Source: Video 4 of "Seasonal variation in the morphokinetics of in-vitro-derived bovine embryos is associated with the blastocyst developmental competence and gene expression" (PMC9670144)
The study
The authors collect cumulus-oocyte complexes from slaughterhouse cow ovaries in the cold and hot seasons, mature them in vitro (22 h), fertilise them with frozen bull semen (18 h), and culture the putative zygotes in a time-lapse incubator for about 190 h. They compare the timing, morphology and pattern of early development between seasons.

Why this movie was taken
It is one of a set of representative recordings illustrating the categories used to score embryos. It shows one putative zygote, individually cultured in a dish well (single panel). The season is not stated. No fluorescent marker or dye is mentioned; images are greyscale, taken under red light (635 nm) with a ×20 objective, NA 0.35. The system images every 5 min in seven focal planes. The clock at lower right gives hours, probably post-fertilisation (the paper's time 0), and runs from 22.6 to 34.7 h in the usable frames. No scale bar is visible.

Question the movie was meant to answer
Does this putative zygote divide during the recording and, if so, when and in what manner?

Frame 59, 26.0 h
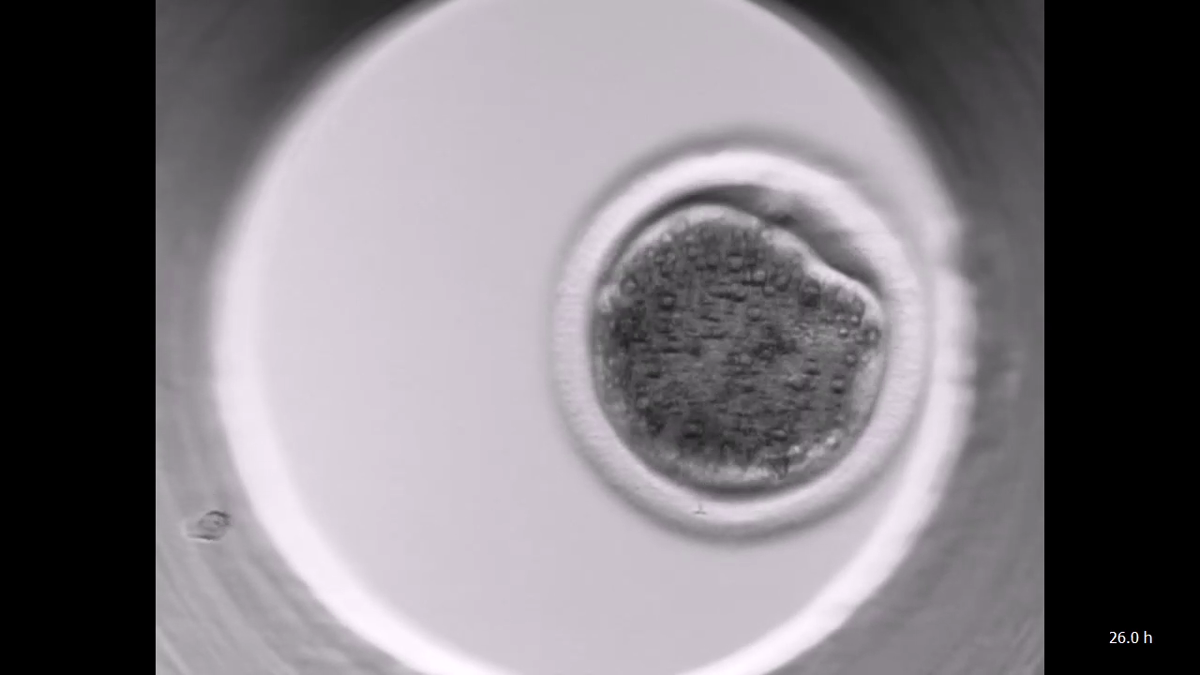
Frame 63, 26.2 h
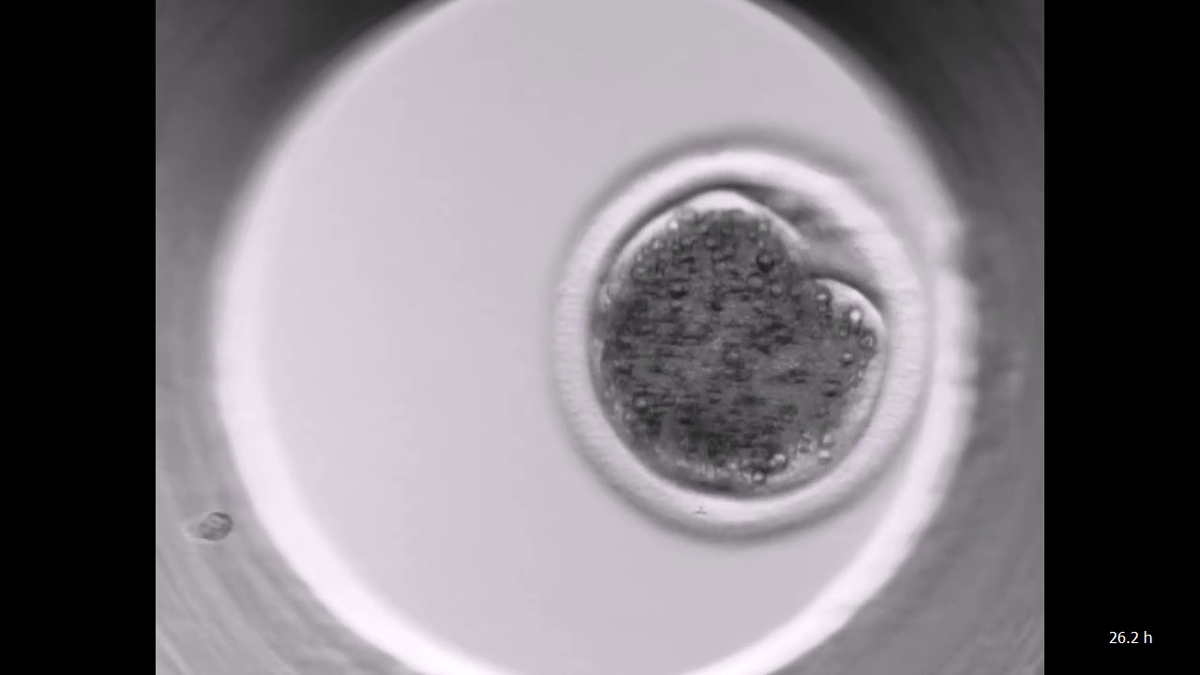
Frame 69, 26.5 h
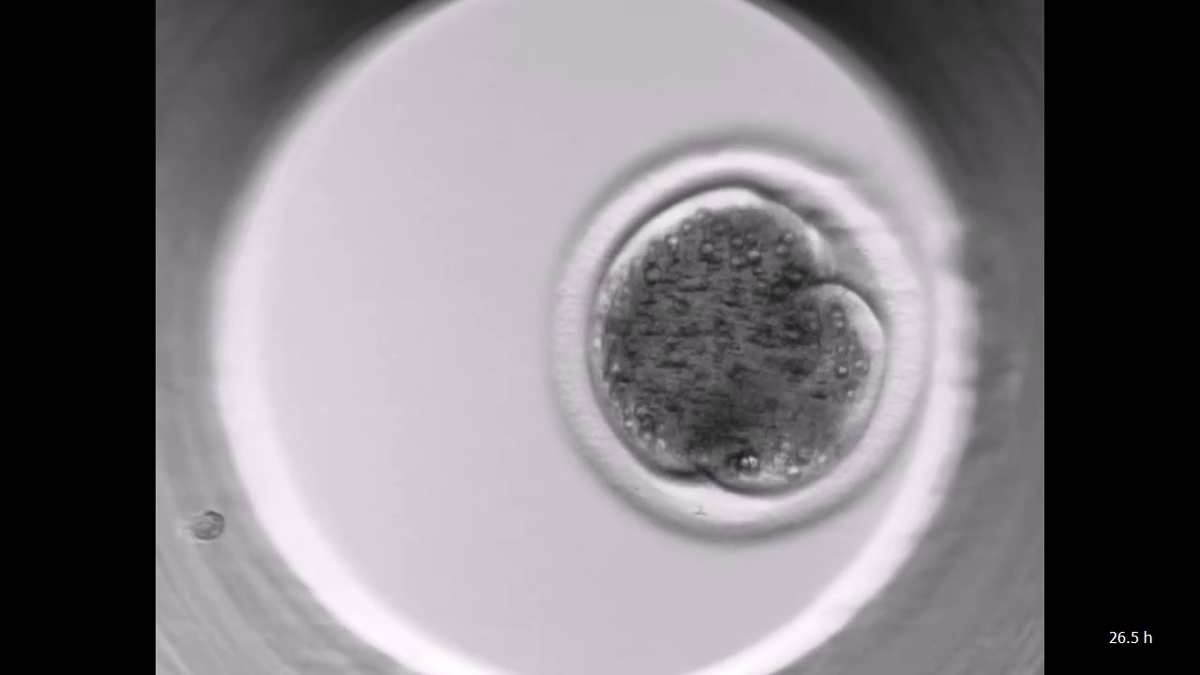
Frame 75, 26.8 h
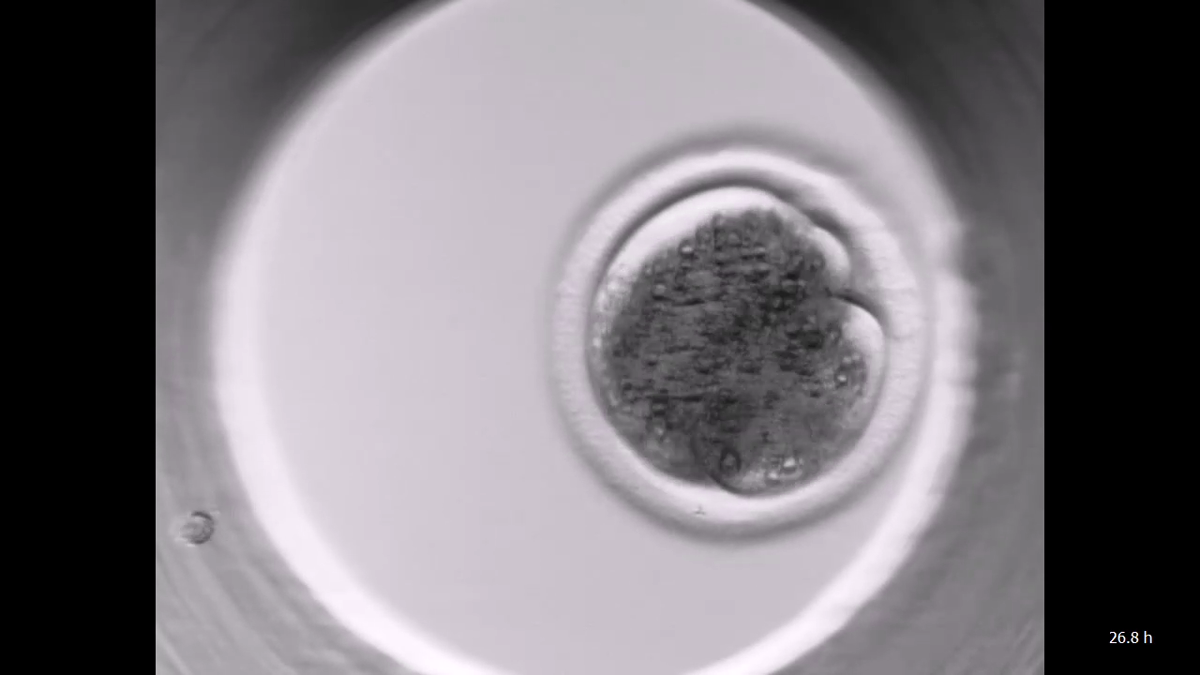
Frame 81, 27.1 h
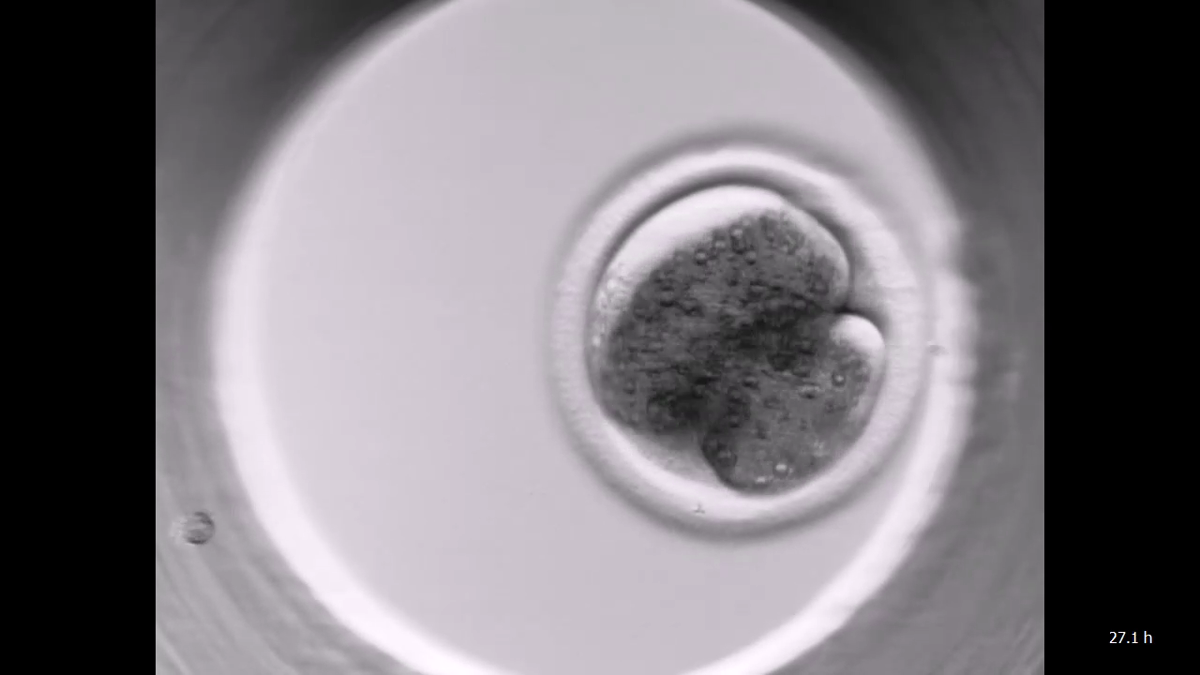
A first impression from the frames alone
The furrow's first side seems to drift toward the smaller daughter, so the inequality may grow during ingression. Seen: at 26.2-26.5 h a line from the first cleft to the second passes fairly near the cell centre (the notes give about a fifth of a radius off). By 26.8-27.1 h the visible tip of the first cleft sits clearly further round toward the smaller daughter, while the second cleft hardly moves. By eye the offset roughly doubles. The larger side's lobed shoulder expands and the smaller shoulder gives way. Known: furrows are usually placed by the spindle, but unequal polar cortical tension can displace cytoplasm and shift a closing ring. Inference: the unequal division may arise partly from pressure or cortical imbalance after a modestly off-centre start, not only from an eccentric spindle. The main alternative is that the cleft lips press together, which moves the visible tip outward without any drift of the ring.

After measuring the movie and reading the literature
Furrow notch moves, but growing inequality is unproven
In one unevenly dividing cow zygote the visible notch of the furrow slides toward the smaller daughter, but the cytoplasm beside it moves along with it in the one focal plane filmed, so the movie does not show that the division became more unequal as the furrow closed.

The question is whether this one unequal embryo (n = 1) becomes more unequal while its furrow closes. The deciding tests, the other focal planes, volumes and a membrane marker, are not available, and correcting for rotation does not make the shift vanish: 2-7 degrees of lip movement remain over frames 63-81. So the claim is neither proved nor fully refuted.

The notch really moves. A kymograph shows the smaller daughter's lip sliding 18 degrees at 0.75 radii between frames 63 and 81. The line through both clefts moves from about 0.2 radii off-centre to 0.29 at frame 81 and 0.42 at frame 93. Within the stated window the gain is 9 to 16 pixels, each with an error of 5, depending on the start frame. The second cleft also moves, about 9 degrees and inward.

The visible notch is a poor marker of the ring, however. It moves outward, from 0.53 to 0.67 radii, while a constricting ring should move inward. Lips meeting over a deeper cleft would do this, but that was not seen directly. The cytoplasm beside the plane moves with it: points on the frame-67 line, carried along the measured flow, end 2 +/- 4 pixels from the frame-81 line and within about 3 pixels of the traced interface at frames 81 and 93. Control lines begun 30 pixels away stay on their own sides.

Some measurements point the other way. Against a straight line, the points lie 15 pixels to the large side by frame 93, and a side-band measure gives net slip of about 4 pixels by frame 81 and about 19 by frame 93. The difference rests on a hand-traced bulge of the interface. The small side's projected share falls from 33% to 29% in the window, but goes on falling to 23% by frame 213, long after the two-cell outline formed. Shape or tilt must change this area, so it does not measure volume.

Of three measurable companions, none labelled unequal, two show offset changes of about 0.1 radii or more, one of them in the opposite direction, and one shows none. Such shifts are not specific to unequal division.

The source passages, Figures 2 and 3 and the legends show end states only. Mis-positioning of a furrow during ingression is already reported in mutant fly neuroblasts. The best reading, about 60%, is an initially off-centre furrow whose apparent drift is mostly co-moving deformation and lip closure; true drift remains possible at about 20%.

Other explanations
1. True drift of the closing ring through pressure or polar cortical imbalance (about 20%). For: small side's projected share falls 0.326 to 0.292 (67-81) to 0.269 (93); lip drift left after rotation correction; straight-chord slip at frame 93. Against: the share keeps falling to 0.229 at frame 213, long after the two-cell outline formed and by about as much, so projected area is not volume here; little slip against the curved interface.
2. Tilt of the division plane, so that one focal plane samples changing parts of the ring (about 18% as main cause, likely a contributor). For: overlapping daughters and a broad dark band; second cleft blurs at frames 73-79 and returns at 83. Untestable without the other planes.
3. Rotation, stage drift or tracing error alone (about 2%). Against: rotation timing does not match, the well is still, the kymograph is smooth.

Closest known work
Nearest, PMC10238489 (opened): in Drosophila pbl-MS neuroblasts the furrow starts in its normal place but abnormally small daughters result, pointing to mis-positioning during ingression; it also cites furrow displacement after polar-contractility perturbation in mammalian cells. Same idea as the reader's; differs in cell, markers and genetic test. What would be left as new is only its occurrence in a bovine zygote, which this movie does not establish.
PMC5680339 (opened): myosin flow timing and spindle position set furrow position and unequal expansion in fly neuroblasts.
PMC9928585 (opened): polar branched actin alters daughter size in fly sensory precursors after ring position is committed.
PMC11151110 (opened): human two-cell blastomeres differ in size; areas measured after division.
PMC9604948, PMC13256426 (opened): same bovine cleavage classes; passages read give no furrow dynamics.
PMC11741683 (opened): mouse oocytes can roll with and rotate within the zona, though this is disputed.
Passages around keywords were read, not whole papers.

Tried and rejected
Rotation as the explanation: tested and rejected as sufficient. Stage drift and a gross focus jump as sole causes. Projected area as a measure of growing inequality: rejected because it keeps falling after the two-cell outline forms. Per-interval slip: too noisy at frames 73-77, only sums used. Movie 3: several furrows, no single chord.

